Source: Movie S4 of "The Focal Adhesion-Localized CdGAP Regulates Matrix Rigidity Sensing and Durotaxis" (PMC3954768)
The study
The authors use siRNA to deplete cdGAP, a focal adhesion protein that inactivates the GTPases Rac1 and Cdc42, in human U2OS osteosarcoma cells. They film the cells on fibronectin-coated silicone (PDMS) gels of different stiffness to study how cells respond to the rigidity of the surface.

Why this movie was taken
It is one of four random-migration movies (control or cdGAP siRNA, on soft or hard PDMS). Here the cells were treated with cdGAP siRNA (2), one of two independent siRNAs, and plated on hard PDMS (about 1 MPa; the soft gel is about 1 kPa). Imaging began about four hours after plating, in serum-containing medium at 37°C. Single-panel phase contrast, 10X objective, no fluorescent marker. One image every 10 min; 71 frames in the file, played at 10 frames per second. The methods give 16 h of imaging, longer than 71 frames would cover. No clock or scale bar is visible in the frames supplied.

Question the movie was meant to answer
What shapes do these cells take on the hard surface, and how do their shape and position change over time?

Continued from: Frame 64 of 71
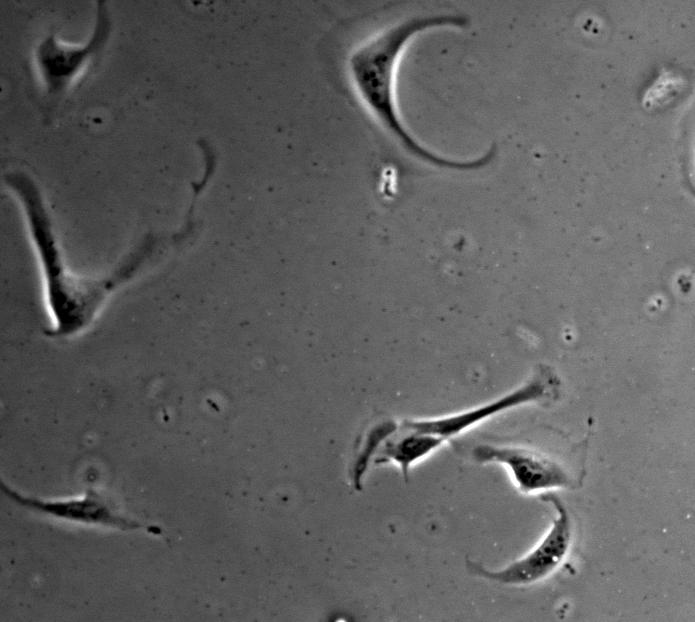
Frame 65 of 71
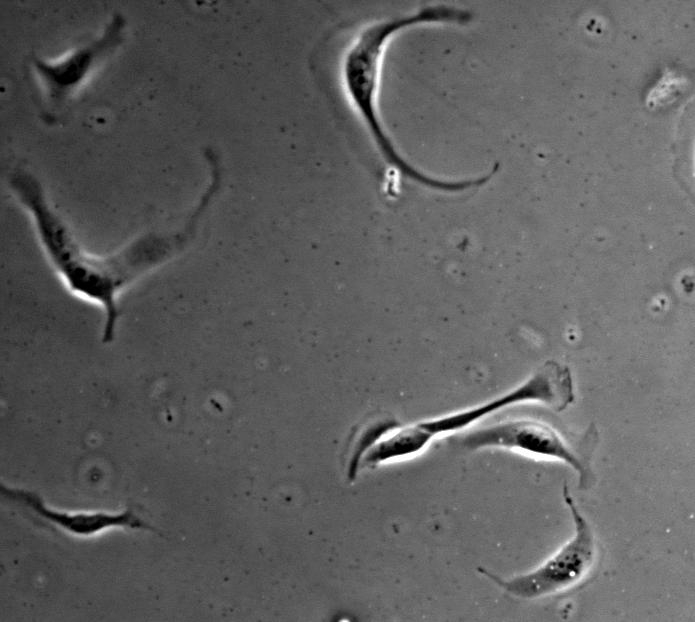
The contacting cells rebuild fronts and draw apart within 10 minutes. The nucleated cell, contracted before, spreads a broad lamella along the edge facing away from the cell below, and its opposite edge becomes a smooth concave rear. As the lower cell's body moves off, its horn thins to a knobbed thread that still reaches up to the nucleated cell's edge, so the tether is stretched and may not yet have released. My doubt about the nucleated cell's front is now weaker, and contact inhibition fits better, though falling tension between the two could also be responsible. The nucleated cell's freed end extends again toward the granular body, and a thin sheet spreads beside its other end, where the beaded thread had lain. Protrusion has probably restarted along old adhesion paths.

The granular body absorbs its spike as the long arm's tip enlarges into a ruffled fan.

The field-edge body shifts along its arm, which thickens out to its far tip, consistent with cytoplasm flowing in. A short process appears beyond its former outline, so it is probably newly extended or a swung corner. The top cell's bow lengthens and narrows further.

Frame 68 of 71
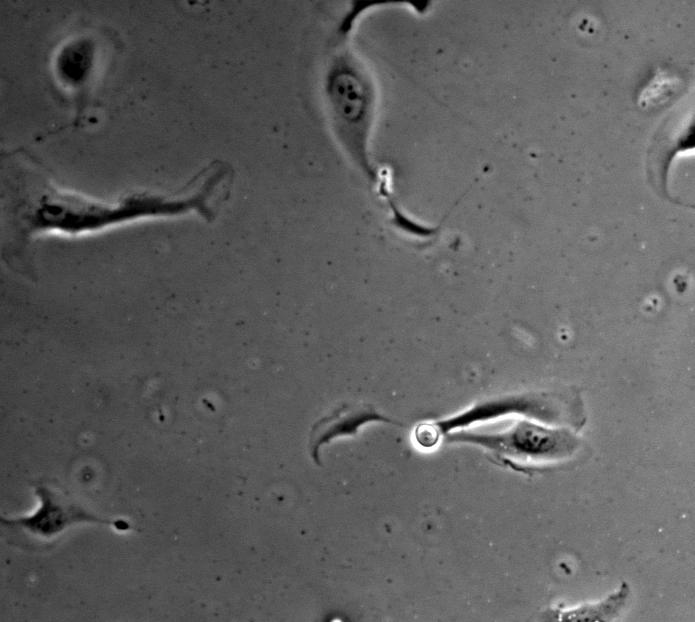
Stretched arms give way and cells recover into flatter shapes within 10 to 20 minutes. The top cell's lower horn thins to a knob-tipped thread whose end barely moves, while the rest shortens into a small arc. Membrane fills the deep rear around its now clearly visible nucleus, so that anchor outlasted the arm behind it.

In the contacting group, the granular body shrinks as the long arm thickens and spreads, leaving a small bright ball at the arm's base. The ball looks smaller than a neighbour's nucleus, so it is probably a retracting tail whose contents moved into the arm. That swings me back toward one cell, though no nucleus shows in the arm and a shrunken dying cell is possible. The crescent moves off lamella-first, trailing a thread that runs back to the ball, so it is still tethered.

The lower cell's link to the nucleated cell parts: 10 minutes in, a beaded stub hangs from the nucleated cell in line with a fine tail on the retreating knob, with no strand visible between them. Within another 10 to 20 minutes the nucleated cell protrudes from its former rear, toward that neighbour, so any contact inhibition was brief.

The field-edge cell straightens between two fans.

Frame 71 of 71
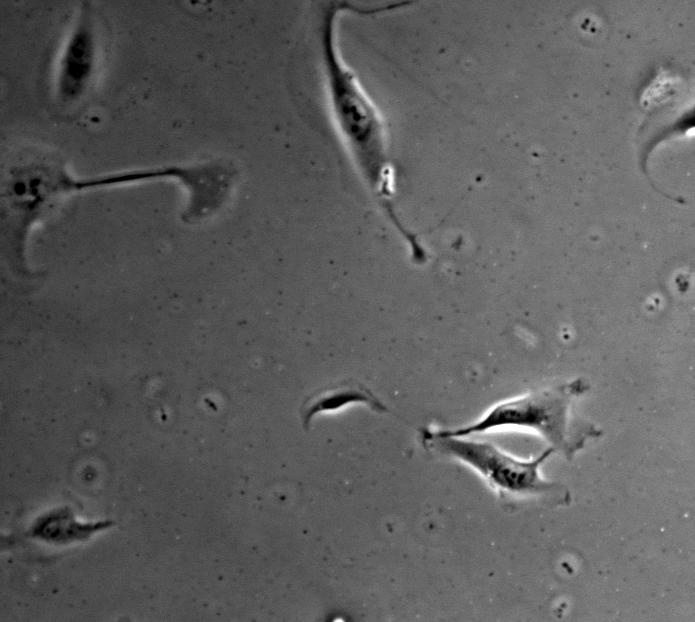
The contacting group argues against a dying cell: the small bright ball persists for 20 minutes, then gives way in the last 10 to a thin stalk ending in a dark knob. The long arm meanwhile gains a granular mound with dark, nucleolus-like spots, so the nucleus has probably moved forward and the ball was a tail whose contents followed. The nucleated neighbour opens a concave edge toward it but stays joined by a spike. The crescent compacts, its thread still running to the knob.

The field-edge cell's nucleus shifts away, its nucleoli now clear in a flat sheet, as its arm thins to a stalk and the tip spreads into a fan. Protrusion there continues far from the body. The top cell's lower arc straightens into a tail and the body stretches into a spindle, while the daughter absorbs its knobbed tail within 20 minutes.

On this hard gel, then, cells cycle through crescents, bows and spindles, often reorienting without travelling far. Control cells filmed on the same gel also form crescents and bows and trail long tails, so these shapes alone cannot be credited to cdGAP loss.

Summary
These osteosarcoma cells crawl by coupling actin-driven lamellae to integrin adhesions, while actomyosin pulls the body and rear. That machinery is inferred: phase contrast shows only its effects. Over about 11 h 40 min, starting about 4 h after plating, cells repeatedly swapped fronts and rears. In the first 3 h, lamellae swept around bodies or, in the upper-left cell, split into competing ends. From 3 to 4.5 h, cells advanced further when one convex lamella dominated, but anchored arms lagged behind. From about 5 to 7 h, concave rears closed and reopened at new angles, with mostly turning and little travel. Meanwhile a body that had left the field most likely returned along its own thread. The lower-left cell most likely divided at about 7 h 10–20 min, and its daughters spread, polarized apart and lost their visible bridge by 8 h 40. Cells then stretched into bows whose arms withdrew, thickened or became new paths. Two lower cells met at about 10 h 10, held fronts facing apart and stretched a tether that parted near 10 h 50, after which one protruded back toward the other. The top cell ended as a spindle.

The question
The movie answers partly. Cells on hard PDMS mostly become crescents with a concave rear and convex lamella, and pass through three-cornered, bow, stalked and spindle forms (frames 1, 36, 53, 63, 71). No shape is permanent: concavities fill and reopen within tens of minutes. Position changes are often local. The top cell's nucleus stays within roughly a cell length between frames 36 and 71, and the field-edge cell's, having moved away by frame 63, is back near its frame 36 position at frame 71. Other cells travel further or leave the field. The control movie on the same gel also shows crescents, bows and long tails, so those shapes are not specific to cdGAP loss. With a handful of cells in each and no scale bar, a difference in speed or turning needs many tracked cells, including the soft-gel movies.

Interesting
1. The small crescent reshaped for hours and moved lamella-first without an evident nucleus (frames 42–71). It probably began as the far tail of the cell whose body left and returned, because threads join crescent, sheet and body (frames 36–52). It could have become an anucleate fragment with self-organized polarity; enucleated cells are reported to polarize and migrate in 2D [PMC7500557]. I am unsure, because it later merged in outline with the granular cell and ended tethered to that cell's tail. In the control movie a tail that snapped off rounded into a ball within about 50 min, so severed pieces need not keep a front. Nuclear and membrane labels would decide; cutting the thread would test whether its movement depends on tension.

2. Thin arms regained cytoplasm, and their tips spread far from the body (frames 28, 65, 71). Retained adhesions may preserve sites for renewed protrusion. The reshaping is clear, the mechanism a guess. Imaging paxillin, actin and a Rac1 biosensor, with local adhesion disruption, would test it.

3. The probable daughters built fronts facing away from each other within about 50 min of first visible cleavage (frames 44–49). Their contact, or polarity inherited from division, may set the rear. One control pair, by contrast, still looked in contact about 5 h after cleavage. I am fairly sure of the sequence but have one example of each. Filming many divisions and separating sisters early, in control and depleted cells, would distinguish these.

